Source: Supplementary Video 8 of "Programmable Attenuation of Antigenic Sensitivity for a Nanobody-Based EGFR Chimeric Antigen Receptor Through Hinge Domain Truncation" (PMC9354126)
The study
The authors build chimeric antigen receptors (CARs) that recognise human EGFR through a camelid single-domain antibody, vary the length of the CD8 hinge between binder and membrane, and test how T cells carrying them respond to different EGFR-expressing cells.

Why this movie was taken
It is one of a set of triple co-cultures in a 96-well plate. Primary human T cells transduced with the sdAb021-34CD8h-BBz CAR (hinge cut from 45 to 34 amino acids) are mixed with SKOV3 ovarian tumour cells and healthy-donor human dermal fibroblasts (HDF); the paper gives a 1:1:1 ratio. Both targets express EGFR. SKOV3 nuclei carry mKate2 (red); HDF are unlabelled; CAR-T cells carry a green marker. Single panel, phase contrast with red and green overlaid, Incucyte imaging. The printed clock runs from 0 to 6 days; the caption says images every 2 h, but 38 frames suggest about 4 h per frame. Field 1.75 x 1.29 mm; scale bar 400 µm. Whether the broad green haze is signal or background is not stated.

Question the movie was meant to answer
What happens to the tumour cells, the fibroblasts and the T cells when all three are kept together for days?

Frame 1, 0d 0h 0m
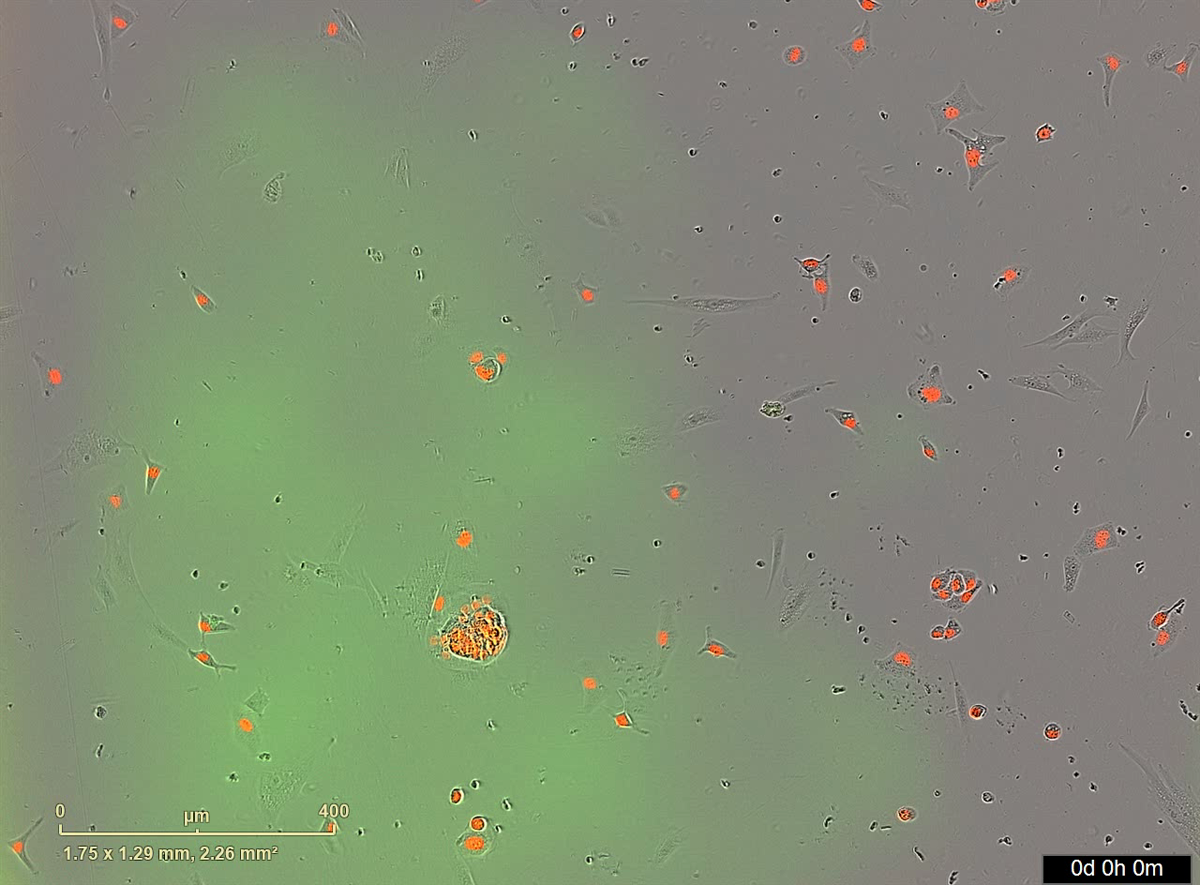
Three human cell types share this well, and the experiment asks whether the T cells treat two EGFR-bearing targets differently. The CAR binds EGFR through a single-domain antibody and signals through 4-1BB and CD3-zeta. In other CAR-T systems, sufficient engagement triggers perforin and granzyme release, cytokine secretion and T-cell division. Shortening the hinge probably limits how well the binder reaches its epitope across the cell-cell gap, so killing may come to depend more on EGFR density. SKOV3 generally carry abundant EGFR and fibroblasts probably less, which would leave the fibroblasts relatively spared.

At the start, both targets are attached and sparse, with much open surface left to grow into. Most SKOV3, identified by mKate2 nuclei, are spread and angular; some are still rounded or in small groups, and one large aggregate packs many nuclei together, probably carried over from seeding. The fibroblasts, lacking mKate2, lie flat as faint spindles or broad granular sheets. Scattered bodies about 10 µm across are probably T cells, mixed with debris. They are mostly single, without the clusters that activated, dividing T cells form, and no widespread killing is evident. The diffuse haze is background, not T-cell marker: the same pattern fills the sister well with untransduced T cells. No marker-positive cell resolves above it yet.

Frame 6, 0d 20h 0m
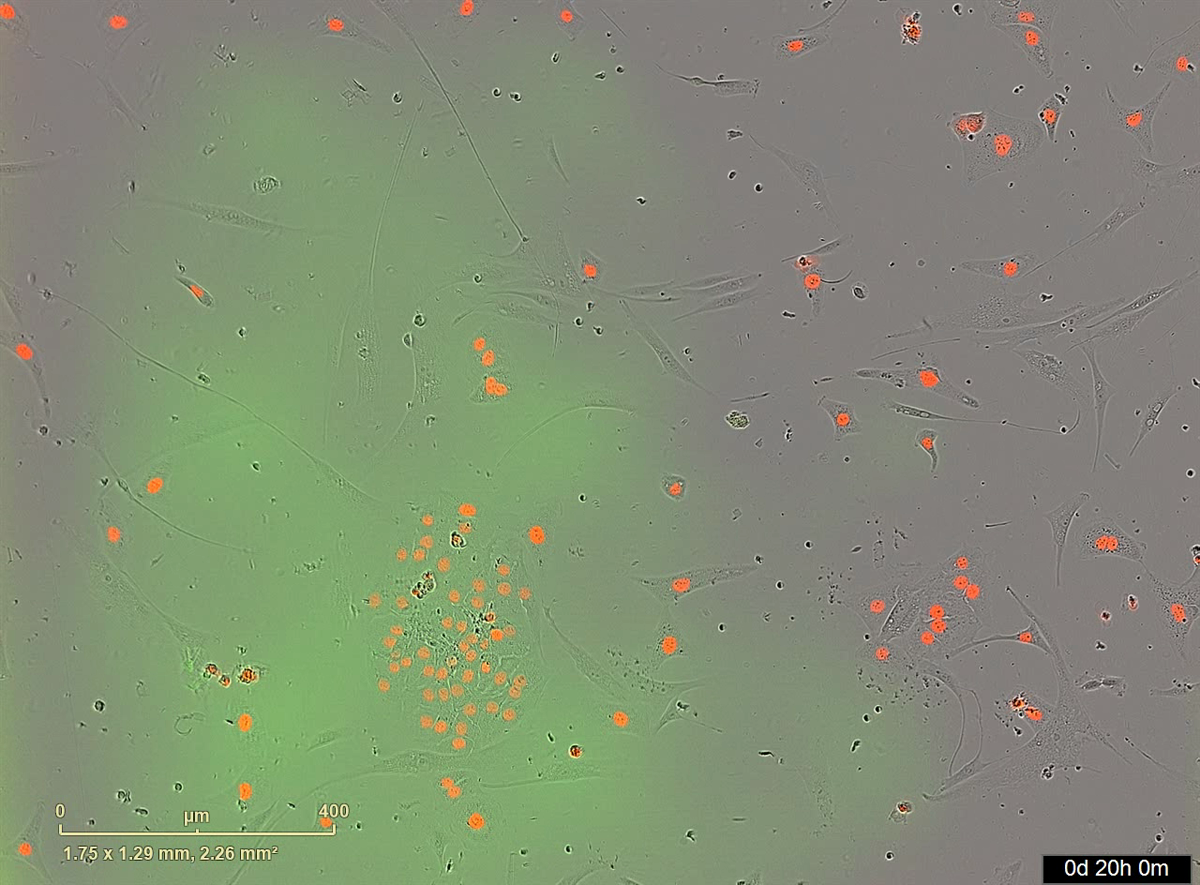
Over the first 20 h, adhesion and spreading dominate, with only scattered tumour-cell death. The large SKOV3 aggregate flattens into a disc more than 200 µm across, mostly within 8-12 h, and the smaller cluster opens in the same way. Integrin-based adhesion to the plastic has probably outcompeted cell-cell cohesion. This supports the aggregate being viable cells clumped at seeding; its many separate nuclei reflect dispersal more than division.

The fibroblasts lengthen and migrate, extending thin processes hundreds of micrometres long, and show no widespread rounding or loss.

Some SKOV3 are failing: near the right edge, two rounded mKate2-positive bodies shrink into small remnants after about 8 h, and dark, rounded clumps appear on the spread island from about 12 h. Beside that island, SKOV3 collapse with leaking mKate2 at 16-20 h, and a weakly marker-positive body lies against them, the first hint of CAR-T contact. Failed division or poor attachment after seeding would look similar where no such body is present. The presumptive T cells remain mostly single, without obvious expansion, so any response is still limited, perhaps because encounters are rare at this density.

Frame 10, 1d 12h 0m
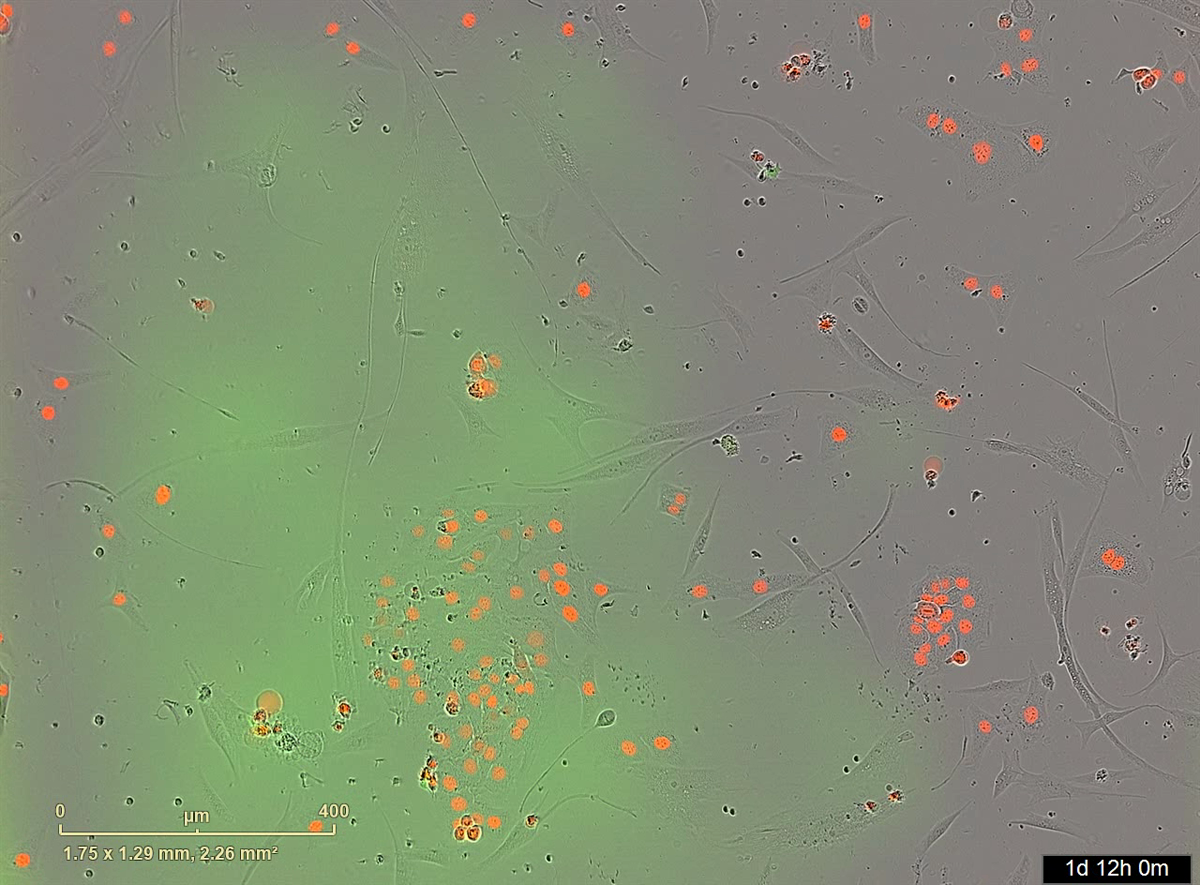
SKOV3 cells are now dividing and dying at once, so any CAR-T pressure is still patchy. In the smaller island, mKate2 nuclei roughly double as the cells pack together, and one rounded cell carries a bar-like metaphase plate, so this is true proliferation.

Elsewhere, well-spread SKOV3 collapse into blebbed clumps within about 4 h, which weakens poor attachment as the cause. Beside the large island, contact comes with death. At 1d 4h a round, marker-positive cell sits on an SKOV3 that has just thrown out mKate2-filled bubbles. At 1d 8h one is pressed against a neighbour that has drawn in around a still compact nucleus, and by 1d 12h only a large bubble and condensed debris remain there. This is the behaviour expected of a CAR-T cell delivering granzymes to successive targets, although I cannot prove it is one cell. The bubbles show that nuclear contents have escaped and the membrane is failing: secondary necrosis or, as in some other CAR-T systems, gasdermin-mediated pyroptosis (PMC7794676).

Most fibroblasts keep migrating and elongating, although one unlabelled spindle near the right edge rounds up and blisters, probably a dying fibroblast.

A few other marker-positive bodies resolve, one beside an mKate2 remnant, but debris could look similar. Presumptive T cells show no clear expansion, so CAR-T killing is now likely but local.

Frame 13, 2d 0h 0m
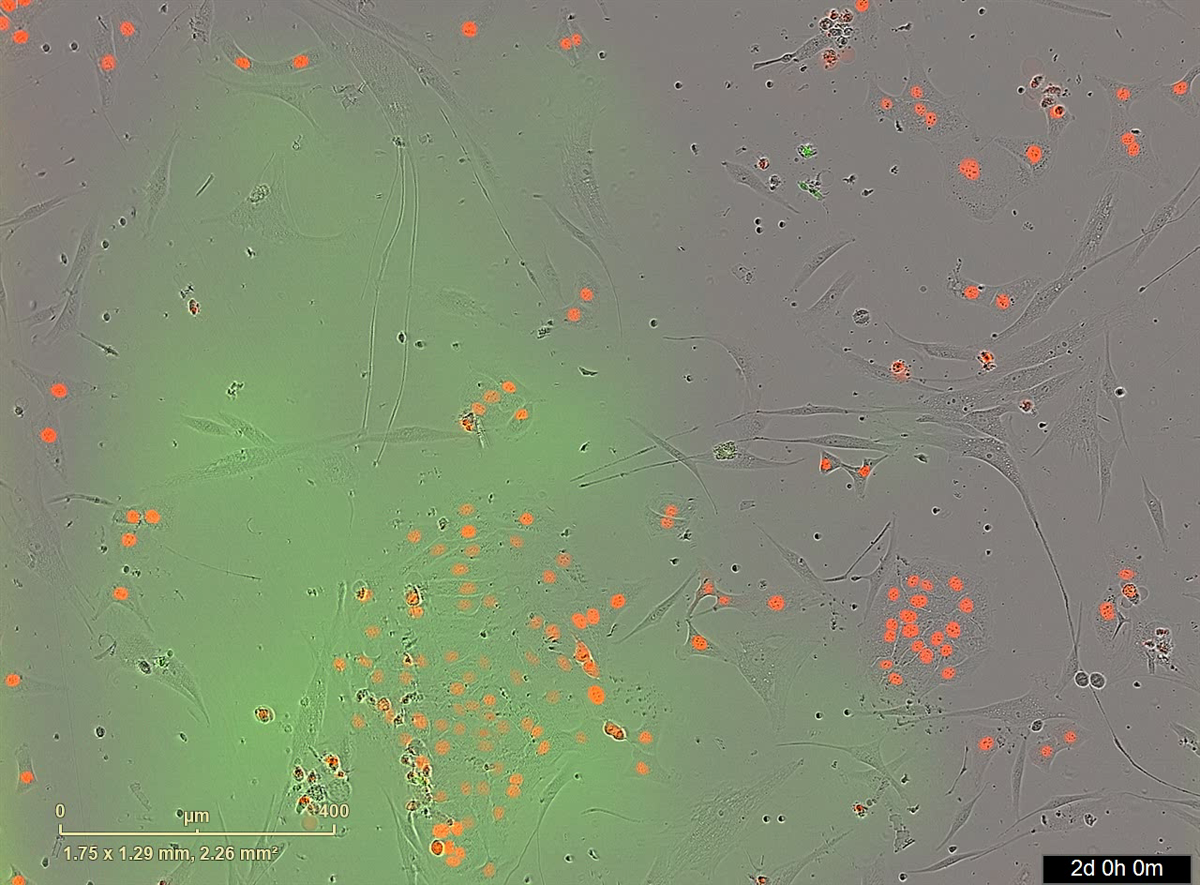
SKOV3 division is outpacing death, so any CAR-T pressure is not yet containing the tumour. One isolated cell above the smaller island rounds up, its mKate2 filling the body as expected once the nuclear envelope opens, and within about 4 h leaves two angular daughters. Other single nuclei become pairs, and the smaller island spreads outward with its metaphase cell resolved. Rounding alone is therefore a poor sign of killing.

Death continues locally: a rounded SKOV3 near the upper right becomes a blebbed clump, and dark, rounded bodies accumulate along one flank of the large island. Older blebbed remnants persist, suggesting slow clearance.

Unlabelled fibroblasts also round transiently, and one becomes two equal, touching spheres, probably cytokinesis. Most stay elongated and motile.

Marker-positive material beside mKate2 debris resolves into two irregular bodies, perhaps separating T cells or fragments. Small bodies crowd one debris cluster, but without clear T-cell expansion.

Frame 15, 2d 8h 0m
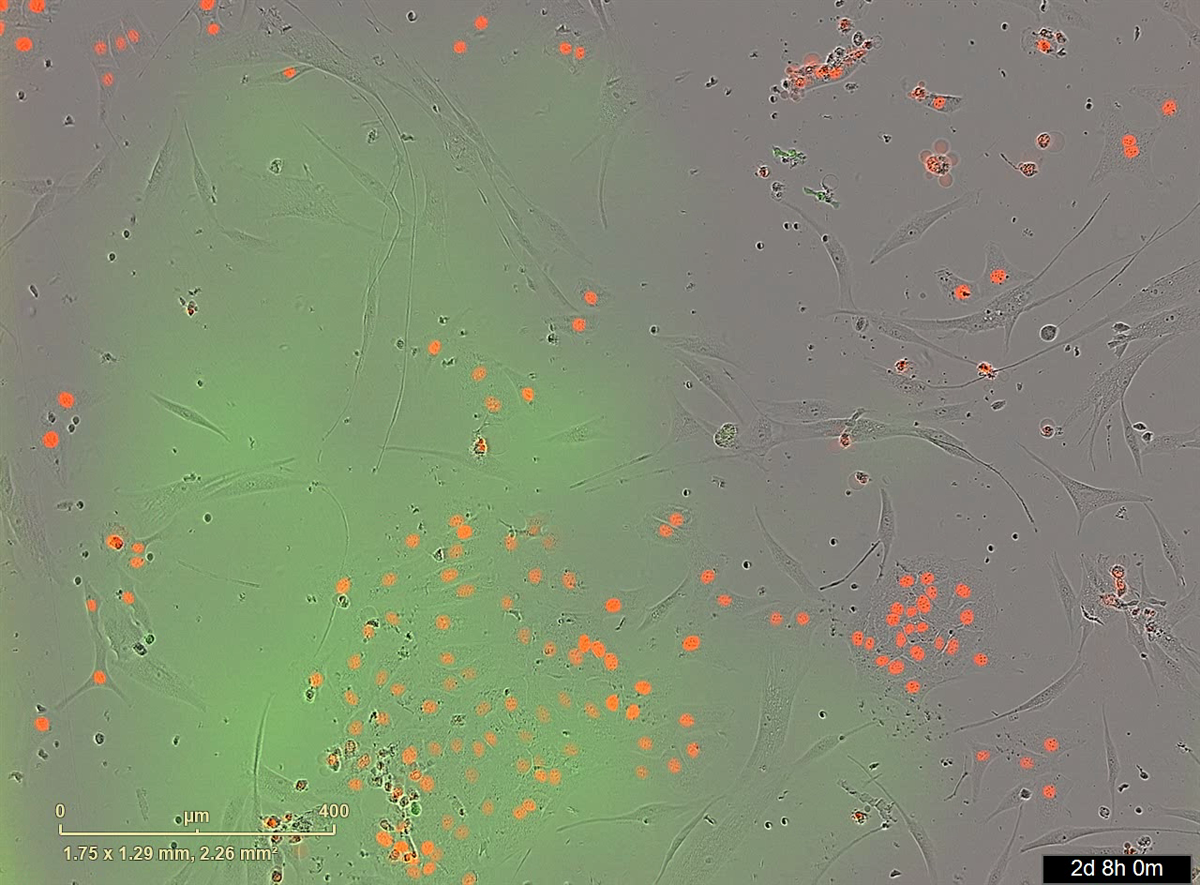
SKOV3 death now outpaces division in the sparse upper-right region, while both large islands keep growing. Within 8 h most of the spread cells there are lost: a group of four draws toward an older debris cluster and, mainly in the last 4 h, merges into a blebbed clump, while a nearby broad cell balloons into mKate2-filled bubbles. At least two neighbours survive. Spatially clustered death fits local CAR-T killing, perhaps several T cells sharing targets, but stress from dying neighbours is possible.

The two new daughters above the smaller island also collapse, so division gave no escape. One remnant lies against a fibroblast that stays elongated, the clearest sign yet of selective loss. Inside the island, two nuclei go diffuse as cells enter mitosis, then extra small nuclei appear; perhaps T cells rarely reach it.

The two touching unlabelled spheres are gone, consistent with completed division. The marker-positive bodies remain irregular and nearly stationary, which favours fragments or stuck cells over patrolling T cells.

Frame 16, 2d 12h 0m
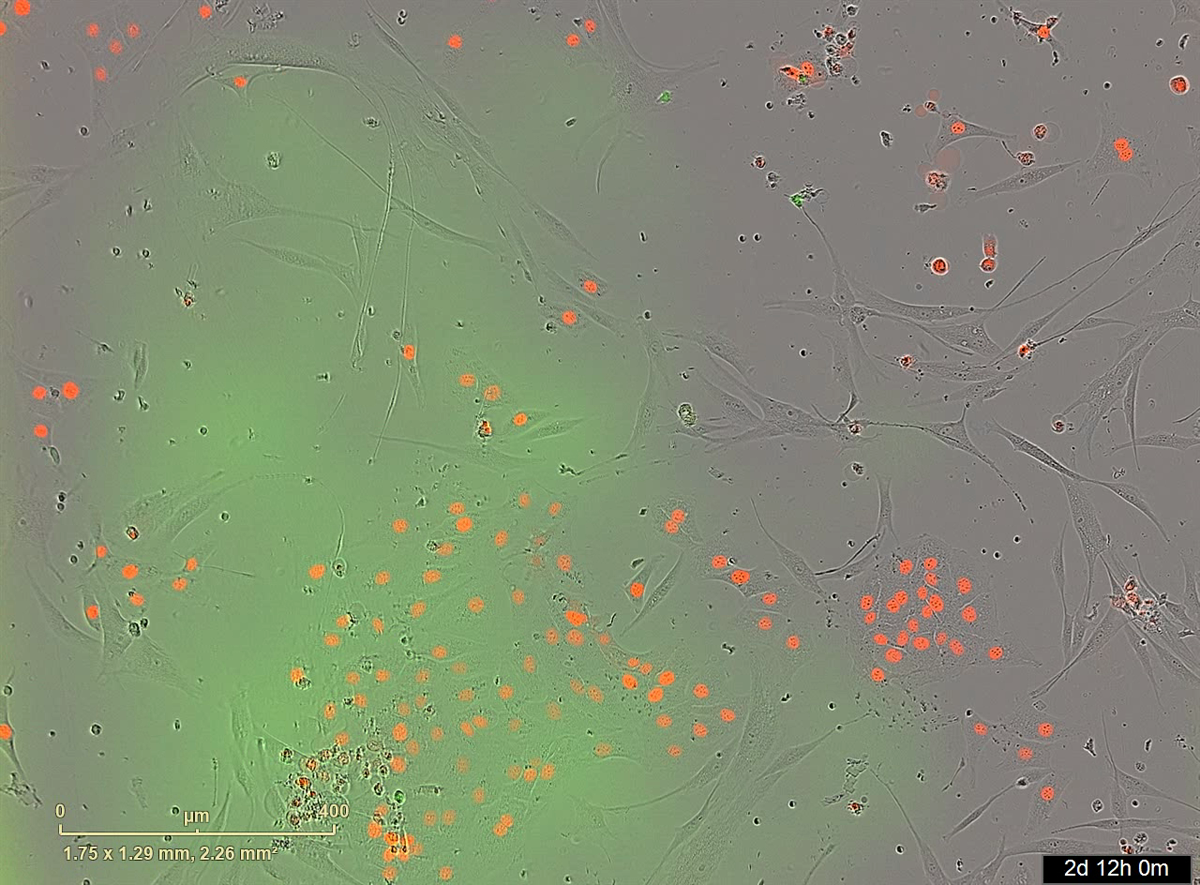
CAR-T pressure, if that is the cause, is now reaching the edge of the large island. At its debris-laden flank, dark, rounded bodies form a dense cluster within 4 h, several carrying mKate2 fragments. Part of this is gathering: an older debris cluster just outside the island is drawn up against the dying cells at its edge, so the cluster is not all new death. A round, marker-positive cell lies among the flank's intact and condensed SKOV3, which favours some T-cell presence, though phase contrast cannot separate the other bodies. The rest of that island and the smaller one keep intact, spread cells, with nuclear number roughly steady in the latter.

In the sparse upper-right region, the mKate2-filled bubbles have mostly collapsed, as expected after membrane failure. The two surviving neighbours, and another cell near the edge, have rounded up; this could be mitosis or early death, and the next frames should tell.

A marker-positive spot now lies on the collapsed SKOV3 clump and others have changed position, so my earlier reading of stationary fragments looks less secure. Fibroblasts beside debris still migrate and stay elongated, supporting relative sparing.

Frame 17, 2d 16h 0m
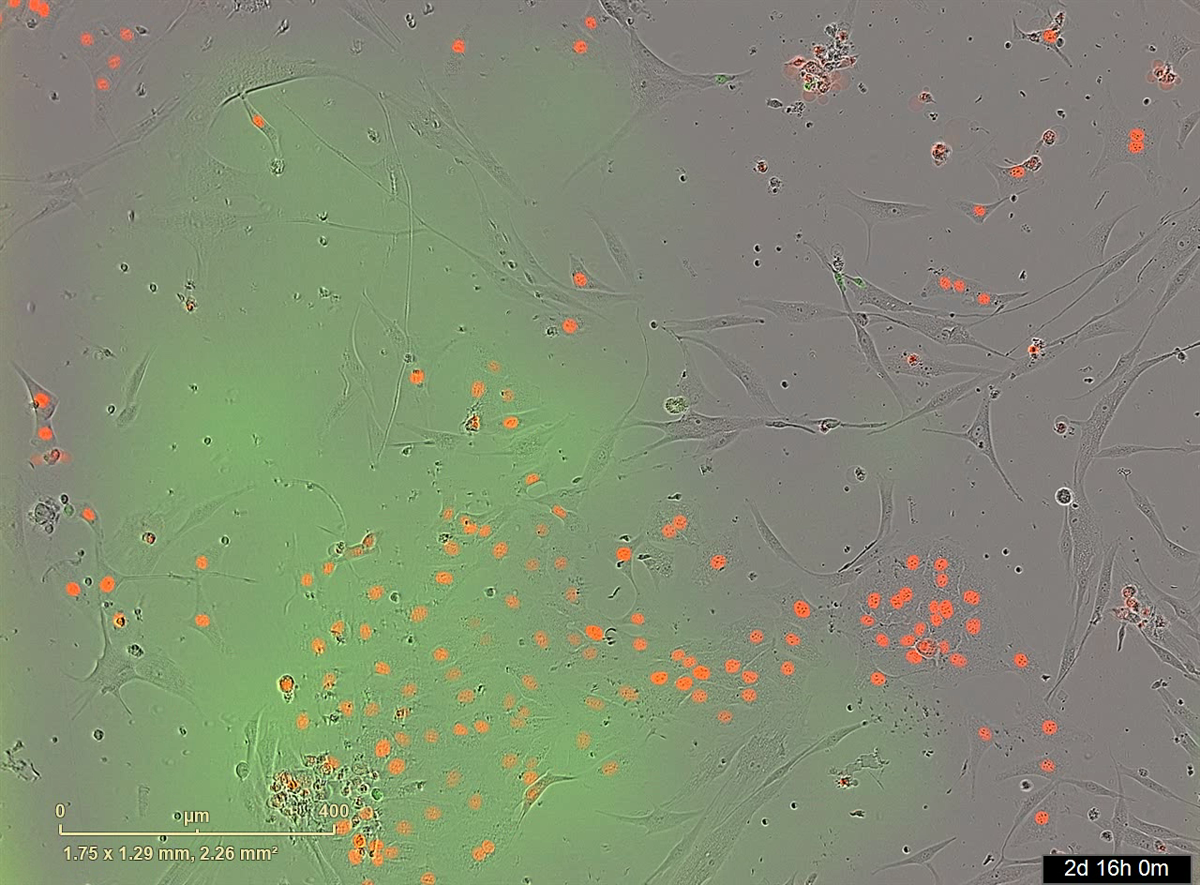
The rounded SKOV3 flagged last time had different fates, so the sparse tumour region is still renewing as it is being killed. The two upper-right survivors have given way to three mKate2 nuclei in spread cells close by, so at least one was probably in mitosis and divided. The cell near the right edge has instead become a blebbed clump. The smaller island keeps its nuclear number, though one cell within it rounds up with textured, dimmer mKate2; mitosis or early death both fit.

The debris cluster on the large island's flank compacts without clearly advancing, so the attack, if CAR-driven, is not sweeping inward.

Marker-positive bodies behave in two ways. Those in the open shift about 80-130 µm, but they lie on fibroblasts, so passive carriage is possible and the movement is poor evidence for patrolling T cells. Others hold their place, one in the upper debris clump and a round one beside the flank's SKOV3, as an engaged T cell might, although trapped debris would too.

Most fibroblasts remain elongated and motile. A large unlabelled blebbed mass appears near the left edge, possibly a dying fibroblast or a cell cluster, so sparing may be incomplete.

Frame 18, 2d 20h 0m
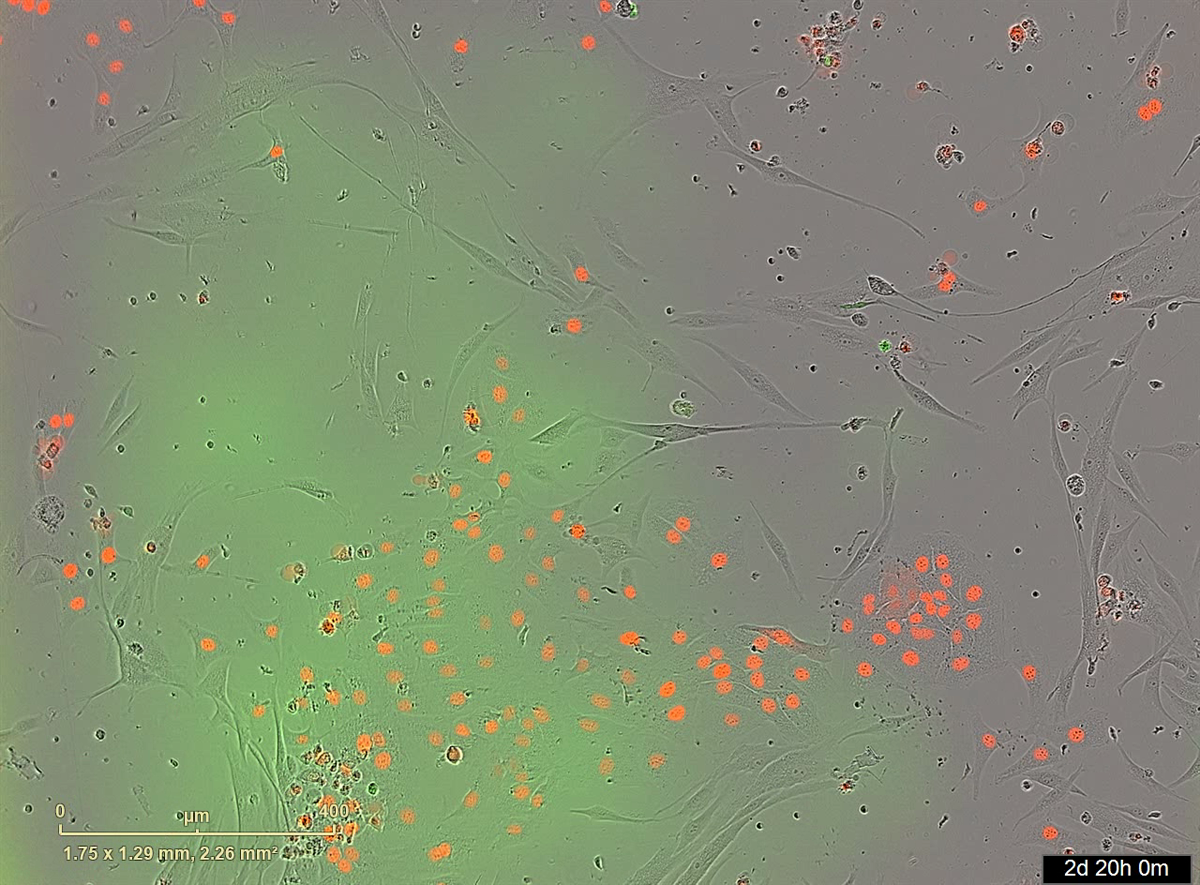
Local SKOV3 loss continues alongside a largely intact smaller island. The rounded, textured cell inside that island is no longer rounded and leaves no blebbed remnant, which favours mitosis over death. Higher in the island, mKate2 now fills a flat cell around two dim, nucleus-like spots; probably nuclear envelopes have just re-formed after division and protein import is incomplete, though nuclear rupture could look alike. A narrow cell beside the large island also carries mKate2 throughout its body, and its fate is open.

In the upper-right region, the spread group with three nuclei draws together beside a leaking bubble, and a nearby angular cell becomes a rounded clump, so recent division probably again gave no protection.

One marker-positive body is now round and free, next to an mKate2 remnant, while another stays elongated on a fibroblast process. Their separation weakens my passive-carriage reading, but no killing contact is proven. Most fibroblasts remain elongated and keep repositioning; the flank cluster is not clearly advancing.

